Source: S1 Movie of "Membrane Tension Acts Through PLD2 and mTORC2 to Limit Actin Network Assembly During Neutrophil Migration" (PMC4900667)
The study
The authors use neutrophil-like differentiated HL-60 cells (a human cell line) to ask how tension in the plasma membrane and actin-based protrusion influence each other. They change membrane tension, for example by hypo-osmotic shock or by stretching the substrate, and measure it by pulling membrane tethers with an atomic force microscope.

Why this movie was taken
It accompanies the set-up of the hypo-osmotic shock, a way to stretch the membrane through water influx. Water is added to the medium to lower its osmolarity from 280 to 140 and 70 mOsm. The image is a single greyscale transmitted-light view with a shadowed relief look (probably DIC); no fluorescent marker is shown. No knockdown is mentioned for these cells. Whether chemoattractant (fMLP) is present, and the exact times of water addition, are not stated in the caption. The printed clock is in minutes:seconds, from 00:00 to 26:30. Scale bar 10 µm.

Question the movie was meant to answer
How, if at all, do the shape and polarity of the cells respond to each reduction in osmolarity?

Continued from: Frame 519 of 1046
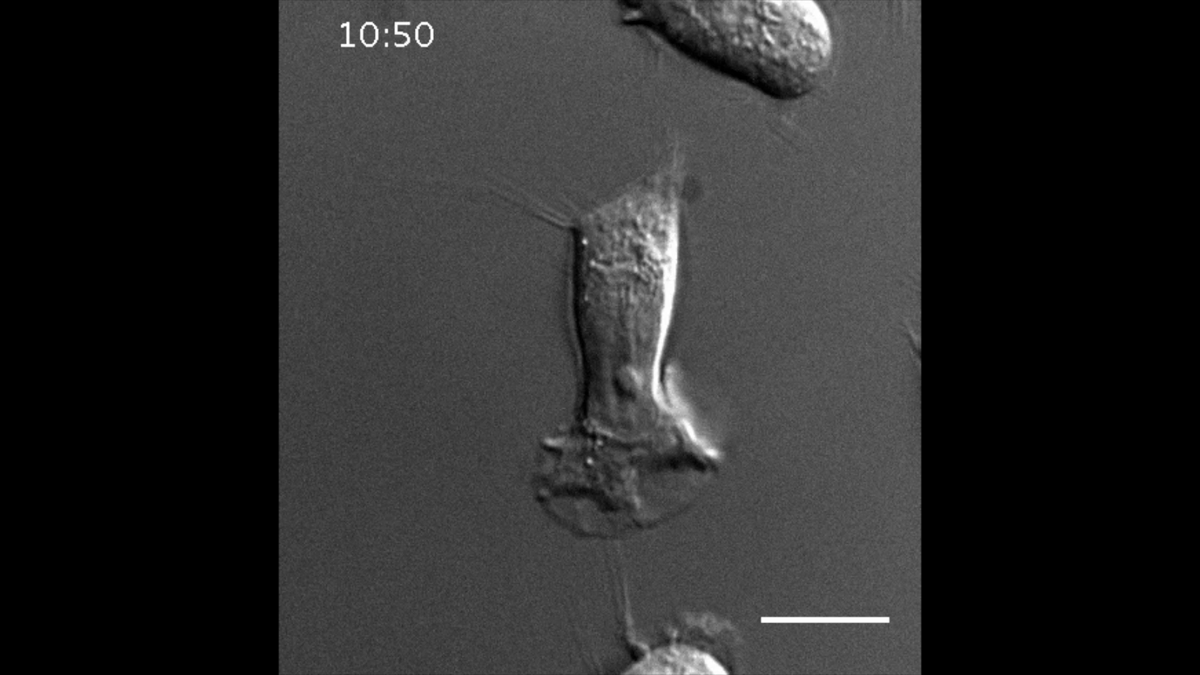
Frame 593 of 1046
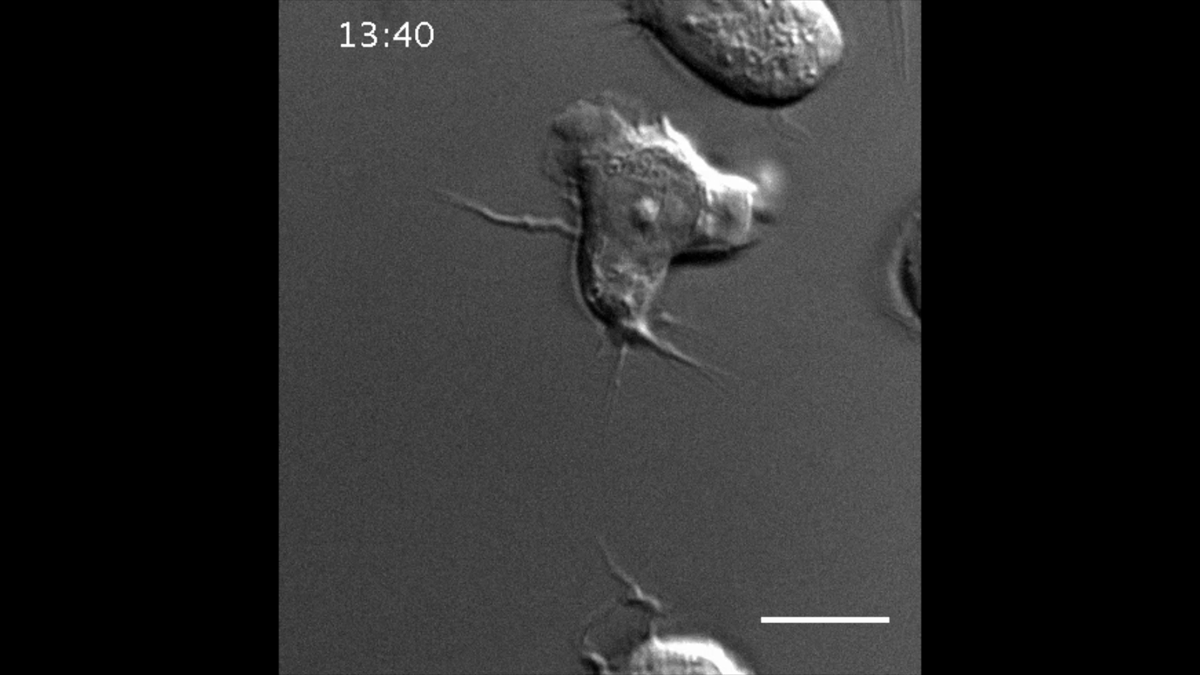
The central cell reverses polarity again in 140 mOsm medium, so the front that won at 10:50 was only a temporary winner. Its fan crumples by 11:10 and heaps up by 11:50, with blurred edges suggesting that it has partly lifted off the substrate. Adhesion and branched-actin support are probably failing there. Small rounded bulges appear on one flank between 12:10 and 12:40, possibly blebs where pressure lifts membrane off the cortex. By 12:40 the cell has shortened from about 28 to 20 µm, and a sheet pushes out of the former rear toward the upper cell. The sheet is a ruffled front by 13:10, while the old front tapers into a rear with retraction fibres. By 13:40 a second lobe projects from the flank, so front competition has resumed. Older fibres on the opposite flank have merged into one kinked strand, probably slack.

The upper cell builds a front between 11:10 and 12:10, then withdraws it by 12:40, while the lower cell loses its ruffle by 11:50. This opposite timing argues against a shared osmotic stall in this interval, unlike the joint reversal just after dilution. Ruffles persist, so some membrane reserve probably remains or has been regained.

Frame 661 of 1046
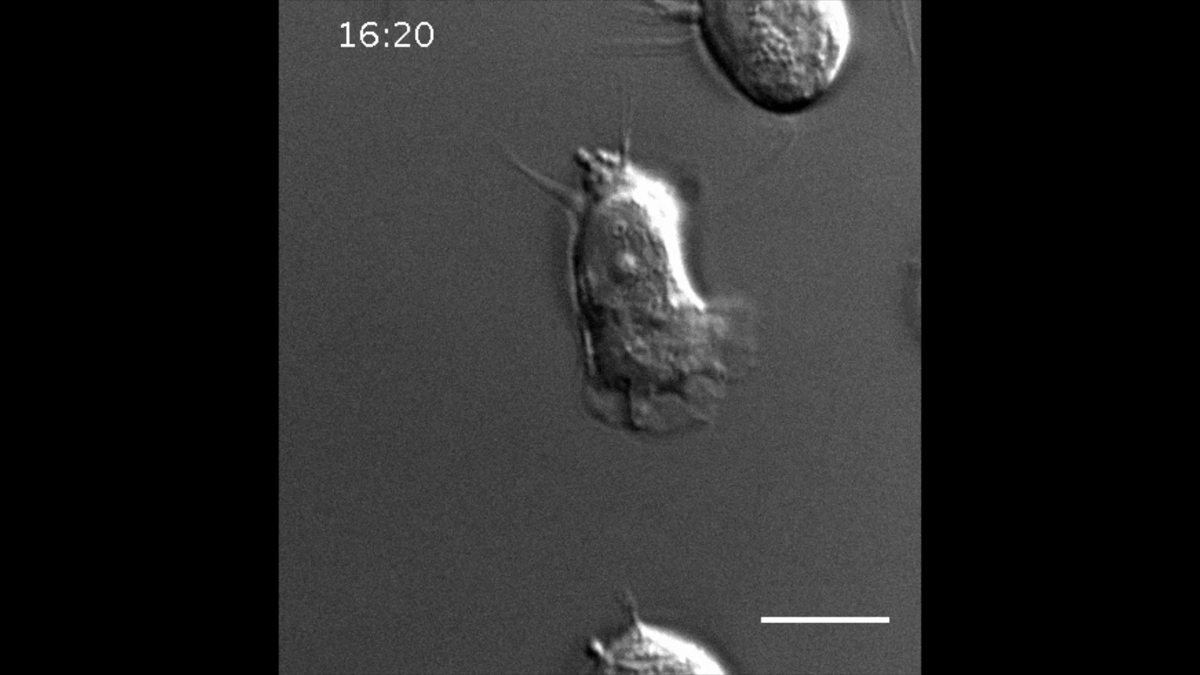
The central cell resolves its front competition and then reverses once more, about nine minutes into the 140 mOsm period, so its polarity machinery still works at half the normal osmolarity. The flank lobe is absorbed by 14:30 as the front facing the upper cell advances. That front then turns aside beside the neighbour's fine fibres and thickens into a blunt, heaped edge by 15:00. Only at 15:20 does a faint sheet appear between the retraction fibres of the old rear. By 16:20 it is a ruffled front about 13 µm wide, with granular cytoplasm following. Losing the old front may have freed actin regulators or eased tension, letting the rear protrude; near-contact with the neighbour could also have triggered the turn.

The old front shrinks to a knot of small lobes, either folded membrane or small blebs; single round bulges also appear on one flank between 15:20 and 16:00. A similar lobed knot formed at baseline, so it need not reflect swelling. With the ruffles, it argues against a fully stretched membrane, though tension and volume recovery remain unmeasured. The upper cell stays smooth and blunt, trailing fibres, while the lower cell regains no obvious ruffle.

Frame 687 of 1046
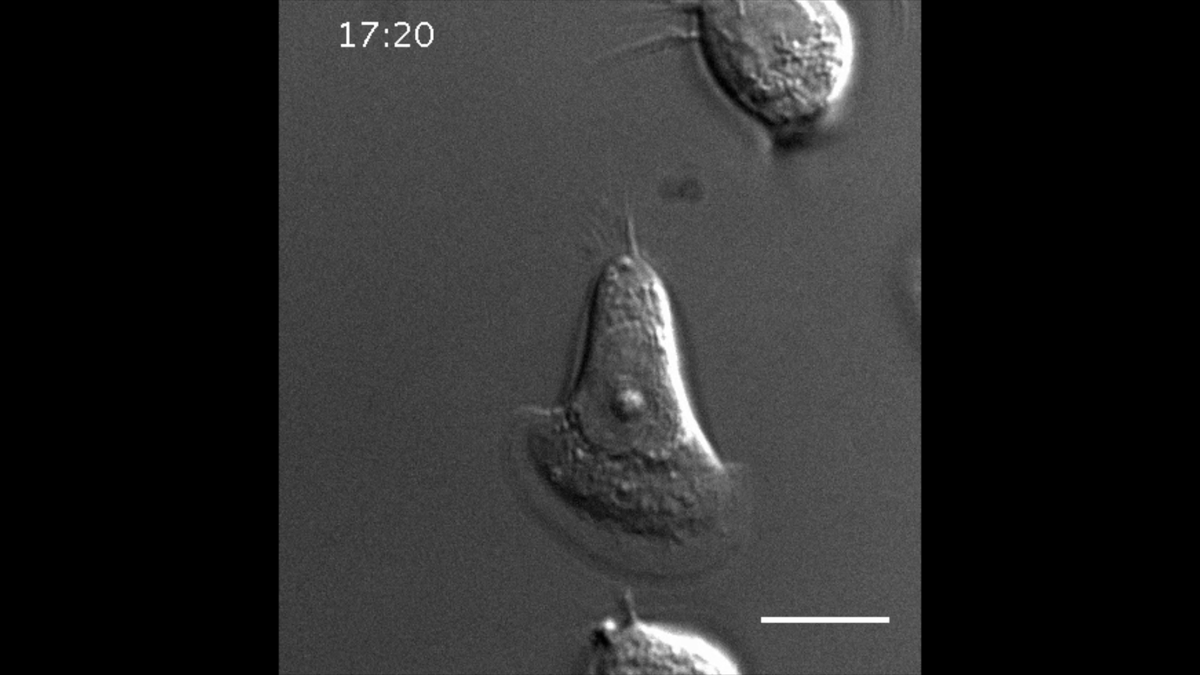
The central cell now consolidates its newest front into one broad, smooth lamellipodium and migrates persistently toward the lower cell, so strong polarity is possible in 140 mOsm medium. A thin sheet emerges ahead of the crumpled ruffles at 16:30; by 16:50 it forms a continuous crescent, reaching about 19 µm across by 17:20. The front gains roughly 11 µm in this minute and the rear about 8 µm, so adhesion release and actomyosin contraction nearly match protrusion. A rounded flank bulge at 16:30, perhaps cytoplasm pushed through a soft cortex, is absorbed by 16:50. Granular cytoplasm packs behind the sheet, followed by a smooth oval body, probably the nucleus.

The rear knot shrinks to a small tip with fine retraction fibres, probably as the advancing cell draws in its folded membrane. This smoothing comes long after dilution, so it need not mean swelling, and coordinated protrusion alone could cause it. The upper cell also starts ruffling at its blunt end from 17:00; the lower cell barely changes.

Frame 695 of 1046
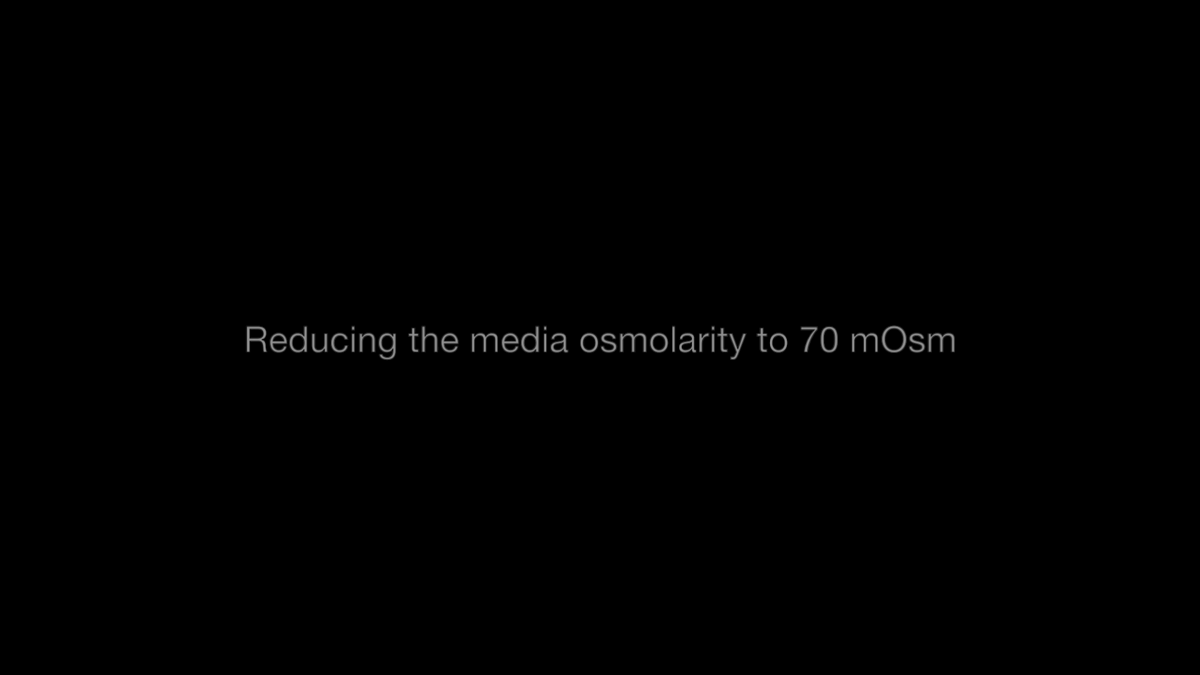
The cells are hidden behind the announcement of 70 mOsm, so nothing can yet be read about this second challenge. As before, the card does not fix when water was added, and the next clock reading will show how long the cells went unobserved after 17:20.

The central cell enters this step with one broad, smooth front and a short tail, a clearer polarised baseline than before the first dilution. It also shows fewer ruffles and almost no rear knot, so it may have less folded membrane to spend, although fine surface folds are not resolved here.

Osmolarity halves again, to a quarter of the original. If the cell shed ions and recovered its volume at 140 mOsm, its water volume would at most roughly double again. If it did not, the swelling would add to what remained. Rounding, blebbing or front loss shared by the cells would now be stronger evidence of an osmotic effect than another single-cell reversal.

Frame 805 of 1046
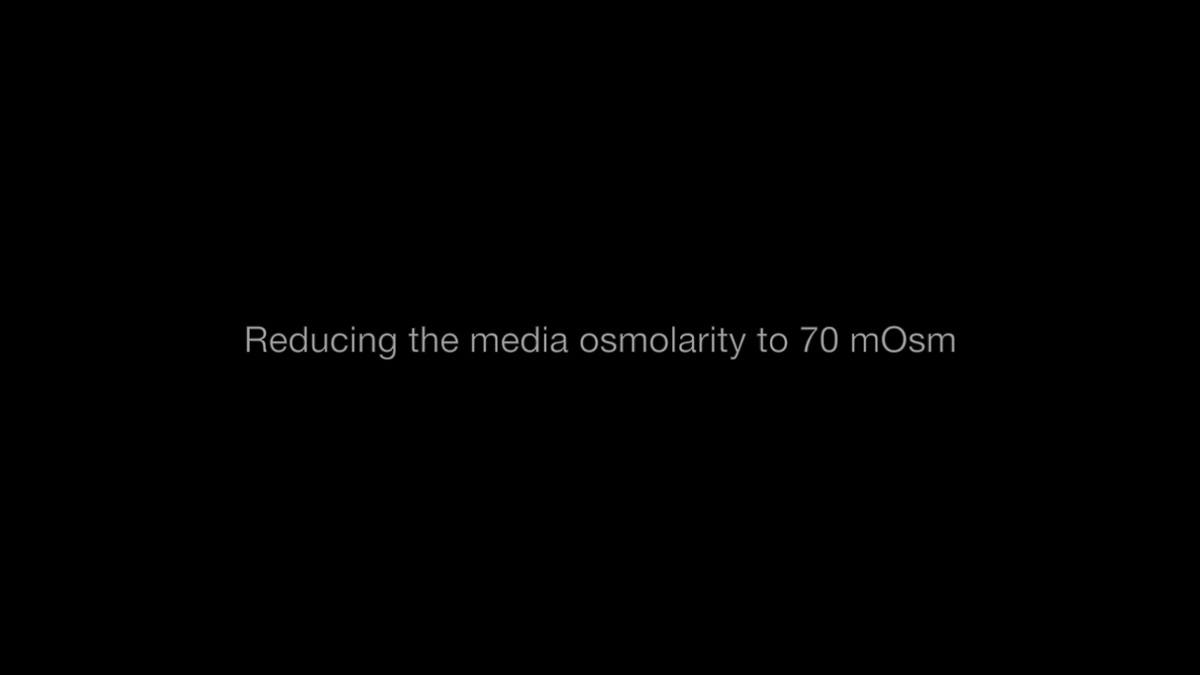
The cells are still hidden behind the 70 mOsm announcement, so this interval shows nothing about swelling, protrusion or polarity. Their last known state is that of 17:20, when the central cell was advancing on one broad, smooth front and the upper cell had begun to ruffle.

When they return, the kind of protrusion will matter as much as whether there is one. A thin, granule-free sheet would suggest that branched actin is still pushing the membrane. Round, smooth bulges would instead suggest blebs, where internal pressure lifts membrane off the cortex, which stronger swelling could favour. A cell that simply stops with a smooth outline would fit tension opposing actin growth, but dilution of the cytoplasm and loss of adhesion could stall it too, and this view alone could not separate these causes.

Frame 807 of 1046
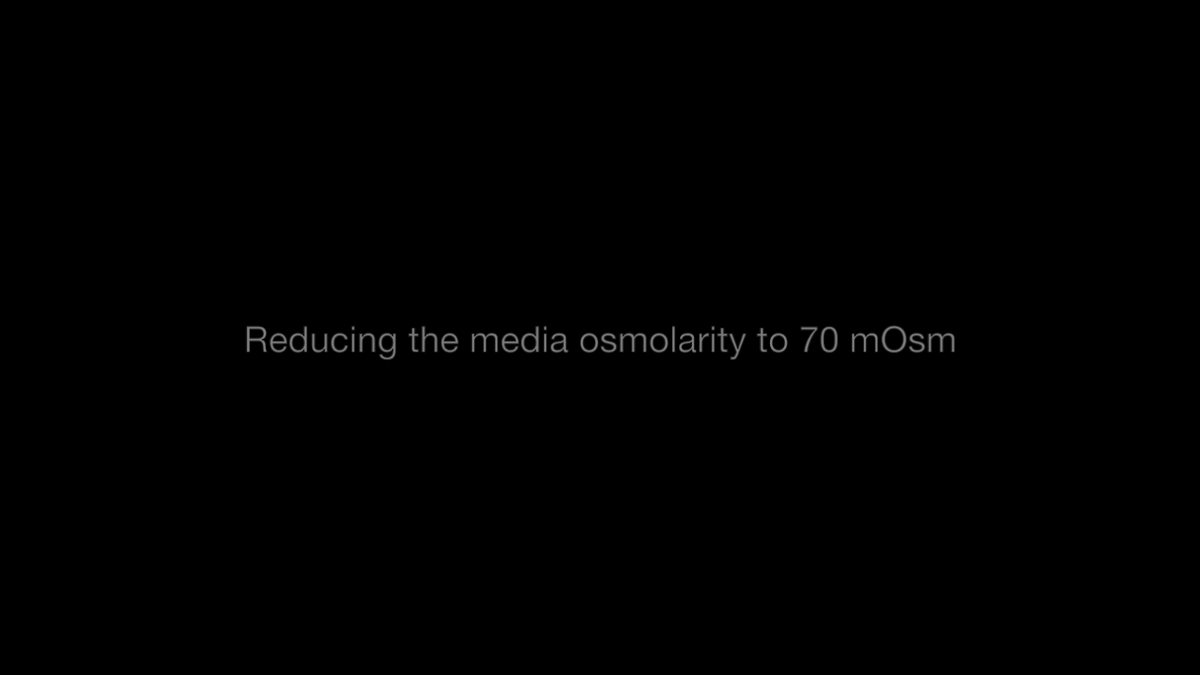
The cells stay hidden while the 70 mOsm announcement fades, so this interval adds nothing about their swelling, protrusion or polarity, and no clock reading yet shows how long they have gone unobserved since 17:20.

When they return, duration will separate explanations that a single shape cannot. In 140 mOsm medium, the central cell rebuilt a front within a minute or two of losing one, much as it did at baseline. A front that stays absent for several minutes, especially in more than one cell, would therefore point to the stronger dilution rather than to ordinary front turnover. Later return of a thin sheet would suggest that the actin and polarity machinery had been restrained but not destroyed, perhaps released as the cells shed ions and water or added membrane to the surface. Lasting rounding would leave open cell damage as well as sustained tension.

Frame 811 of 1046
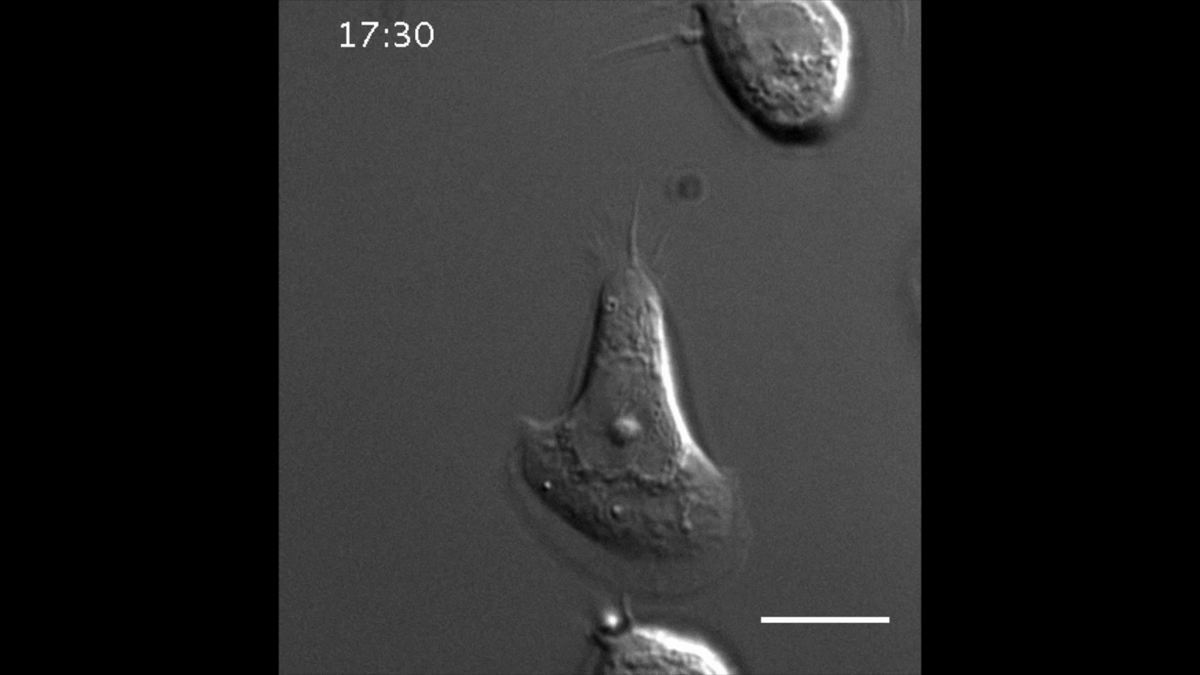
The central cell is still strongly polarised as the 70 mOsm period opens. The clock reads 17:30, and the image brightness and contrast shift abruptly after 17:20, consistent with water having been added in the unseen 10 seconds, so the early response should be visible. A continuous, granule-free lamellipodium still rims a front about 19 µm wide, as at 17:20, and the narrow rear trails retraction fibres. Branched actin is probably still supporting this edge; no rounding or blebbing is evident in this cell. Either little water has entered, or the membrane reserve is still absorbing the swelling.

The clear region behind the granules is probably the nucleus, and the knob over it is probably a nucleolus. The upper cell has lost the ruffle that projected from its blunt end at 17:20 and now has a smooth outline there, but one time point cannot separate swelling from ordinary turnover. The lower cell bears a small, round bulge, already hinted at by 17:20, either a bleb or a retraction remnant, near the central cell's approaching front. Near-contact could therefore also affect that front.

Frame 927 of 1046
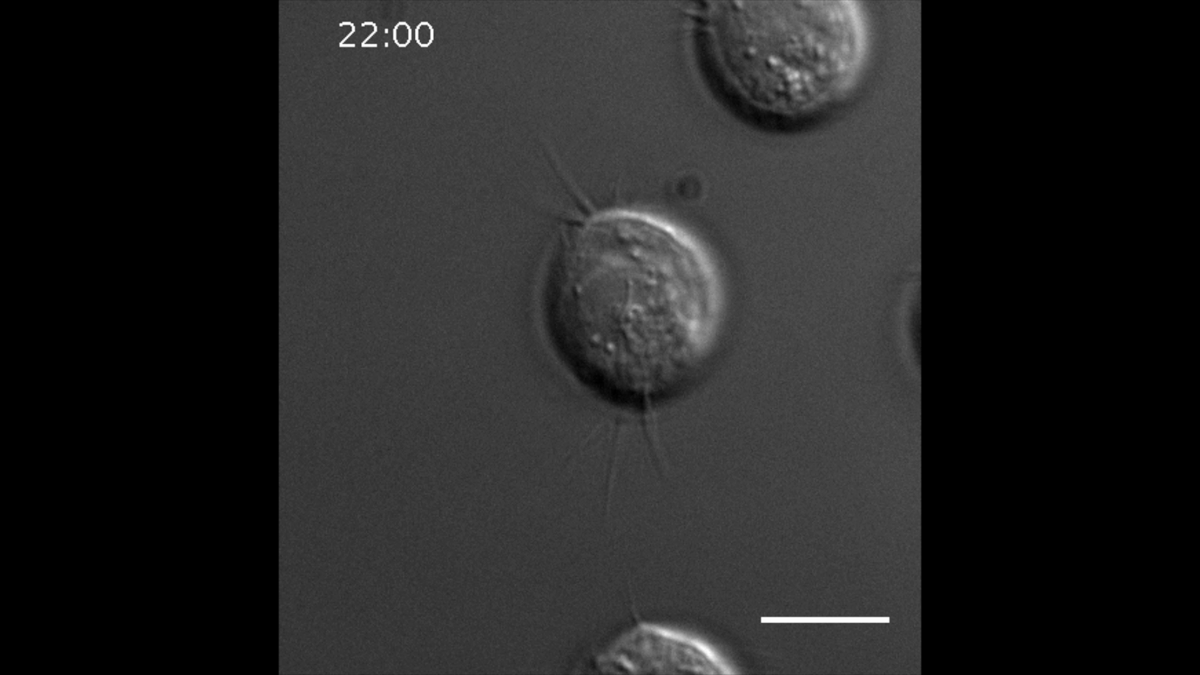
The cells now lose their fronts and round up together, and unlike the brief joint reversal after the first dilution, this response does not resolve. The central cell's thin sheet meets the lower cell by about 17:50 and is largely gone by 18:10. A waist then separates the front lobe from the body, and by 19:00 that lobe is a small knob, with a thin strand still reaching toward the lower cell. The old rear widens into a thin, clear, fringed sector by 19:20, perhaps an attempted reversal, but it is withdrawn and no front follows. By 20:30 the cell is nearly round, and at 22:00 it measures about 14 by 15 µm, with fibres at both former ends.

Contact with the lower cell could have triggered the first collapse, but the upper cell also rounds by 19:40 without visible contact. Water influx has probably exhausted much of the membrane reserve, raising tension against actin assembly. Cytoplasmic dilution or weakened adhesion could contribute. The central cell has lacked an established front for about three minutes, longer than most earlier turnovers. The smooth outlines without obvious blebs suggest that membrane-cortex attachment largely holds. Neither cell has yet visibly recovered.

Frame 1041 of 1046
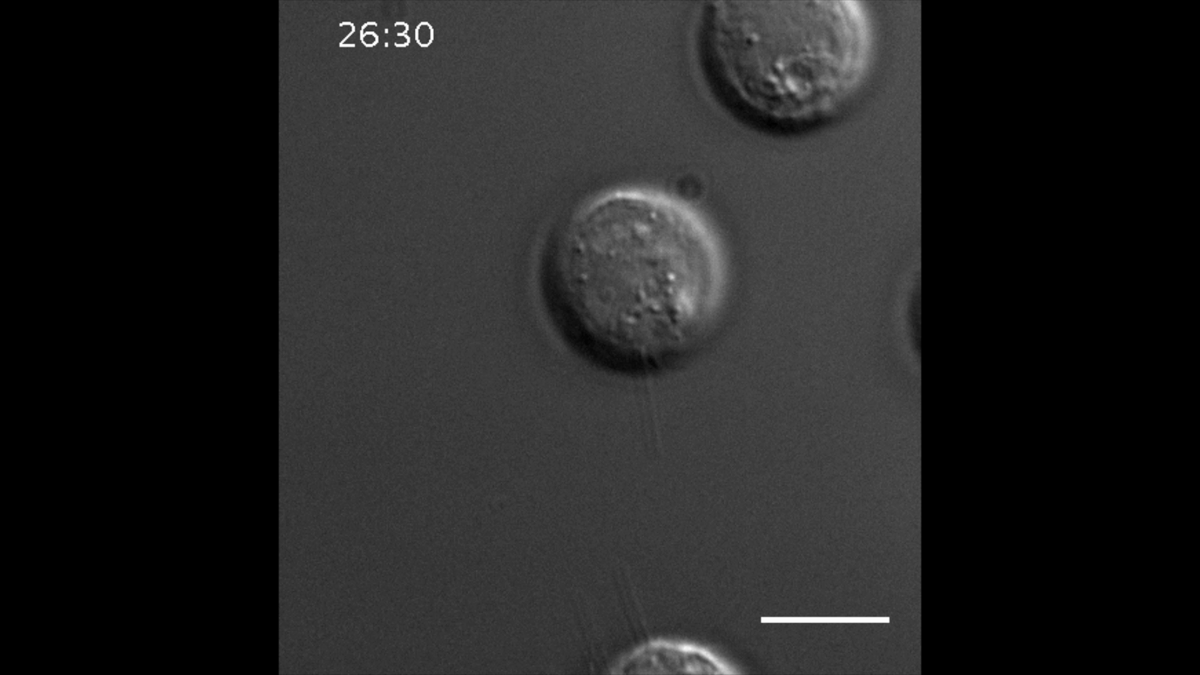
The cells remain locked in a rounded, front-free state to the end of the 70 mOsm period. The central cell has now lacked an established front for over seven minutes, far longer than its turnovers at 280 or 140 mOsm. By 22:40 it loses its upper fibres and some lower ones and shifts about 1.5 µm toward the upper cell, probably an elastic adjustment as tethers released rather than migration. It then stays nearly circular, and its diameter holds at about 14 µm to 26:30. The upper cell sheds its visible fibres and stays round, while the visible part of the lower cell smooths into an arc, its fibres persisting.

The central cell's granules look more separated and change position, consistent with diluted cytoplasm. Sustained membrane tension probably suppresses actin assembly at the edge, but dilution, lost adhesion or injury remain possible. Outlines stay intact without obvious blebs, arguing against gross lysis. The steady diameter shows no volume recovery, although a small loss would go undetected. Without return to normal medium, reversibility is untested. Polarity thus recovers in 140 mOsm but not in 70 mOsm medium here.

